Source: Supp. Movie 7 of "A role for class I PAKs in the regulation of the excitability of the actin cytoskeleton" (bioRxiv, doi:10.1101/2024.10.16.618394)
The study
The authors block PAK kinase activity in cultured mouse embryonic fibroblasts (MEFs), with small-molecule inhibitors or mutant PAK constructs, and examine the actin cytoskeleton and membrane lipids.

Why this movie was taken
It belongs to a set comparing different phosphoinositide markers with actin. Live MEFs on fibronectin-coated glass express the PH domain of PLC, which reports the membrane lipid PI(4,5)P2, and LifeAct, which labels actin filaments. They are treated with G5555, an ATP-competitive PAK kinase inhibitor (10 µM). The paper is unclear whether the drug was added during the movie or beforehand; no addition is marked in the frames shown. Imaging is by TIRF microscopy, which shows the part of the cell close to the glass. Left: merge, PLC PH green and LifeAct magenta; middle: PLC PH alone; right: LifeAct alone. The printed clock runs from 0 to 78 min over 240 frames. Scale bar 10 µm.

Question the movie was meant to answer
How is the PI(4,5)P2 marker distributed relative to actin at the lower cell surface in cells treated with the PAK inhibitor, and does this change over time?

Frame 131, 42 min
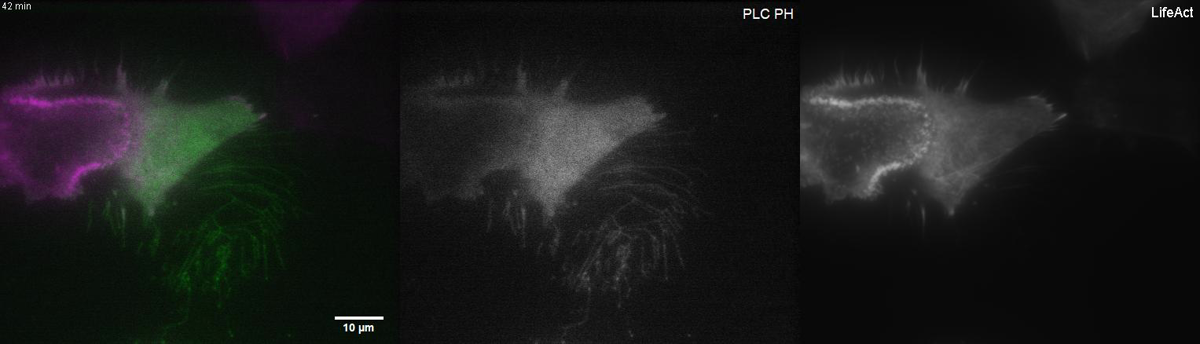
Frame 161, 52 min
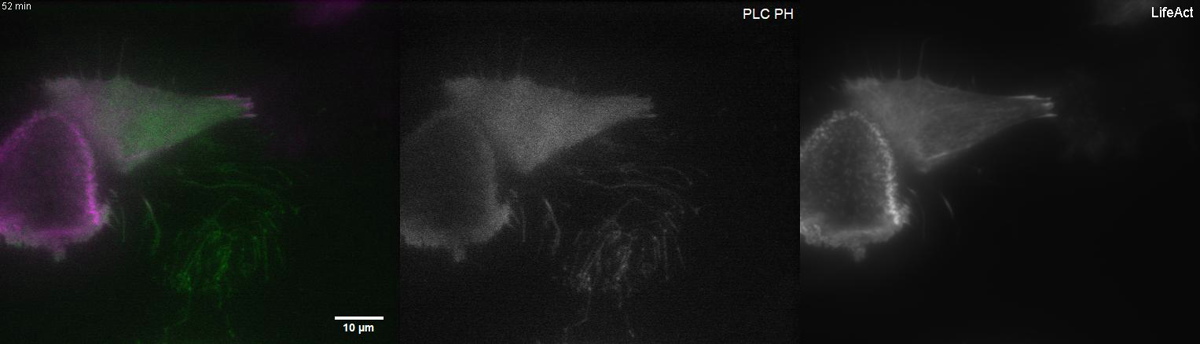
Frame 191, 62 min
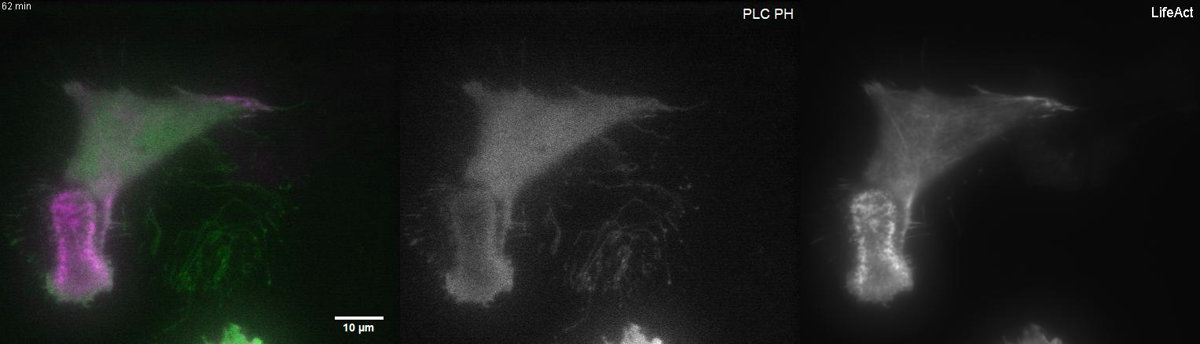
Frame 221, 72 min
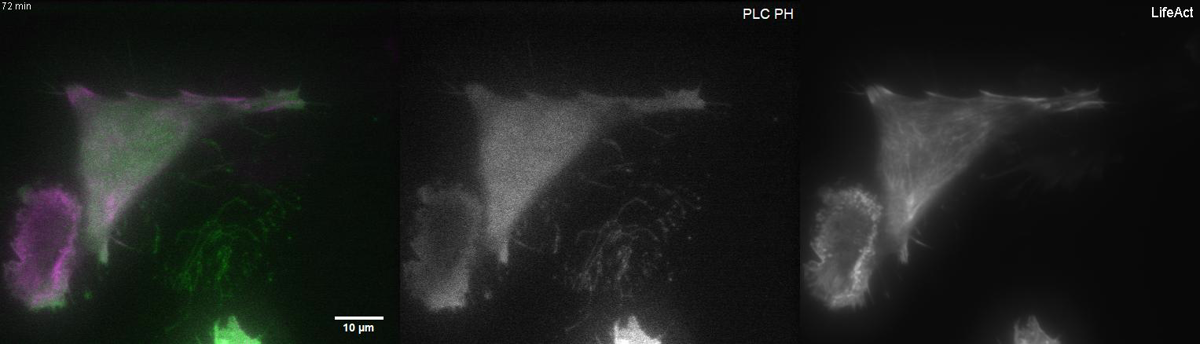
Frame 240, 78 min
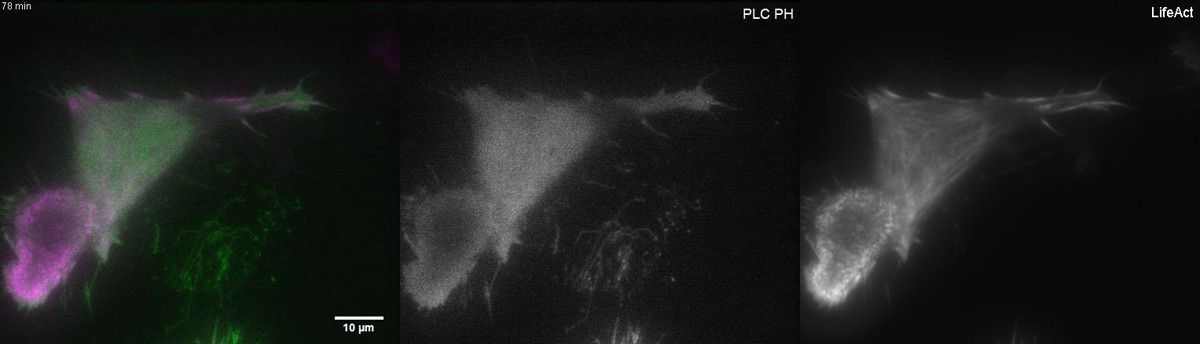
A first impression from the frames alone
The cell nearly splits, or may briefly split, along the wave border. Seen: a dark cleft opens between the two territories at about 44-57 min and closes by about 60 min. A second opens from about 69 min along the new border. At 71-74 min (frames 219-226) the ring and sheet seem to touch over only a short stretch. Established: actin waves can drive fission of motile Dictyostelium cells. Inference: protrusion carried by the ring and contraction of the bundled sheet pull apart, so a fibroblast may come close to wave-driven fission outside mitosis. My earlier reading that the parts stay joined is least secure in frames 219-226.

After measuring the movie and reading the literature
A fibroblast narrows at an actin-wave border
In one fibroblast whose PAK enzymes are blocked, dark clefts open twice beside a travelling actin ring, but only the first narrows the join between the two parts and both close again, so the cell is not shown to split.

Under PAK inhibition this fibroblast is divided into a territory ringed by actin foci, poor in the PI(4,5)P2 marker, and a marker-rich sheet. The first reader saw dark clefts along the border and asked whether the cell nearly, or briefly, splits. The tests that would settle it (photobleaching between halves, 3D membrane imaging, a nuclear marker, blebbistatin) cannot be run on these files.

Two clefts are real and both close again. Only one narrows the join. In the first, the LifeAct neck falls from 13.2 um at frame 138 to 4.4 um at 174 and is 9.2 um at 192, although at a lower threshold it falls only from 16.0 to 12.1 um. The cleft floor stays above glass, but glow from the two bright edges would give nearly the same values, so the bridge is only marginally resolved. The PH joining path is no clean proof either: it was even lower in most of frames 126-140, when the parts were visibly joined.

In the second, where the reader was least sure, the bridge is plain: PH 80-87 and LifeAct 85-88 mid-cleft, against 23-31 at its ends. Its width, 10.0-11.5 um, matches the fully merged cell at frames 192-208. It is a dim line along the ring, not a near-split.

One cell is the better reading. It starts as one outline; at frames 55-65 the ring covers nearly the whole footprint and the sheet regrows later; at frame 200 the marker shows no step between the parts. Two cells are unlikely but not excluded. Membrane lifted off the glass may explain much of the first cleft.

Lobes neck in two of five other movies opened, one cell each. In Movie 2 an actin-ringed patch draws out a lobe that thins to a thread. In Movie 6 an actin-rich island hangs by a dim bridge and re-merges, but it carries less PIP3 marker than the body, which counts against a PIP3-rich wave pulling off. Neither shows the border cleft seen here, and there is no untreated TIRF control.

The source shows an early still of this movie for PI(4,5)P2 exclusion and no necking. Its journal version states at least an hour of prior treatment. That is the nearest paper opened; what remains new is one reversible narrowing in one cell. Cytofission is already a known class (PMC2645504, abstract), and wave-driven fission of Dictyostelium is recalled but was not retrieved. That the wave, or contraction of the sheet, causes the narrowing is inference.

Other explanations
1) Cleft 1 is membrane lifted off the glass with thick cytoplasm above (about 0.5; compatible with the explanation above). For: intermediate, not glass-level, light on the cleft floor. Against: blur alone gives nearly the same values.
2) Two touching or overlapping cells (about 0.12). For: different PH/LifeAct ratios and independent motion late on. Against: single outline, takeover and regrowth in a check, seamless merging; the ratio is explained by PIP2 exclusion from rings. No nuclear marker, so not excluded.
3) Brief severing and re-fusion in cleft 1 (about 0.05). For: marginal bridge. Against: cleft floor stays far above glass at the resolved narrowest point; quick re-fusion would be unusual (established knowledge).
4) Ordinary lobe or tail retraction, with the wave incidental (about 0.35 as driver). For: fibroblasts commonly do this, and cleft 2 does not narrow the cell. Against: the dark cleft lies along the ring border both times.

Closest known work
Nearest opened: PMC12273633 (keyword passages), the journal version of the source. Same: this movie, actin rings, PIP2 exclusion, waves that drive protrusion. Left as new: only the descriptive detail that the join between ring territory and sheet narrowed once and recovered.
Not opened, abstract only: PMC2645504, model of locomotion, cytofission and fragmentation; same kind of outcome, but a model and complete fission. PMC3199247 and PMC2851664, Dictyostelium PIP3/actin patterns and actin waves; same organisation, no fission in the abstracts. PMC4802415, PAK inhibition switches Rac/Rho and motility; no splitting in the abstract.
From memory, not retrieved: wave-driven cytofission of motile Dictyostelium (Flemming and colleagues, PNAS 2020), probably the true nearest result.

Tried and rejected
Brief split at frames 219-226: rejected, join about 10-11 um wide, as in the merged cell. 'Two near-splits': reduced to one. First neck-width script failed because glass connects around the cells; redone with barriers. Max-min path overstates joining through blur, so halo controls were added. Movie 6: the early PIP3-bright lobe (frames 36-54) shrank and is gone by about frame 72; the later island (frames 84-112) is a different, actin-rich lobe with less PIP3 marker (52-65) than the body (133-168), so it is not a PIP3-rich territory pulling off. Its dim bridge has no halo control. Movie 2: display brightness jumps between frames, and the rise of the path value from 22.9 to about 34 near the end may run through a neighbouring process, so thread continuity there is not proven.

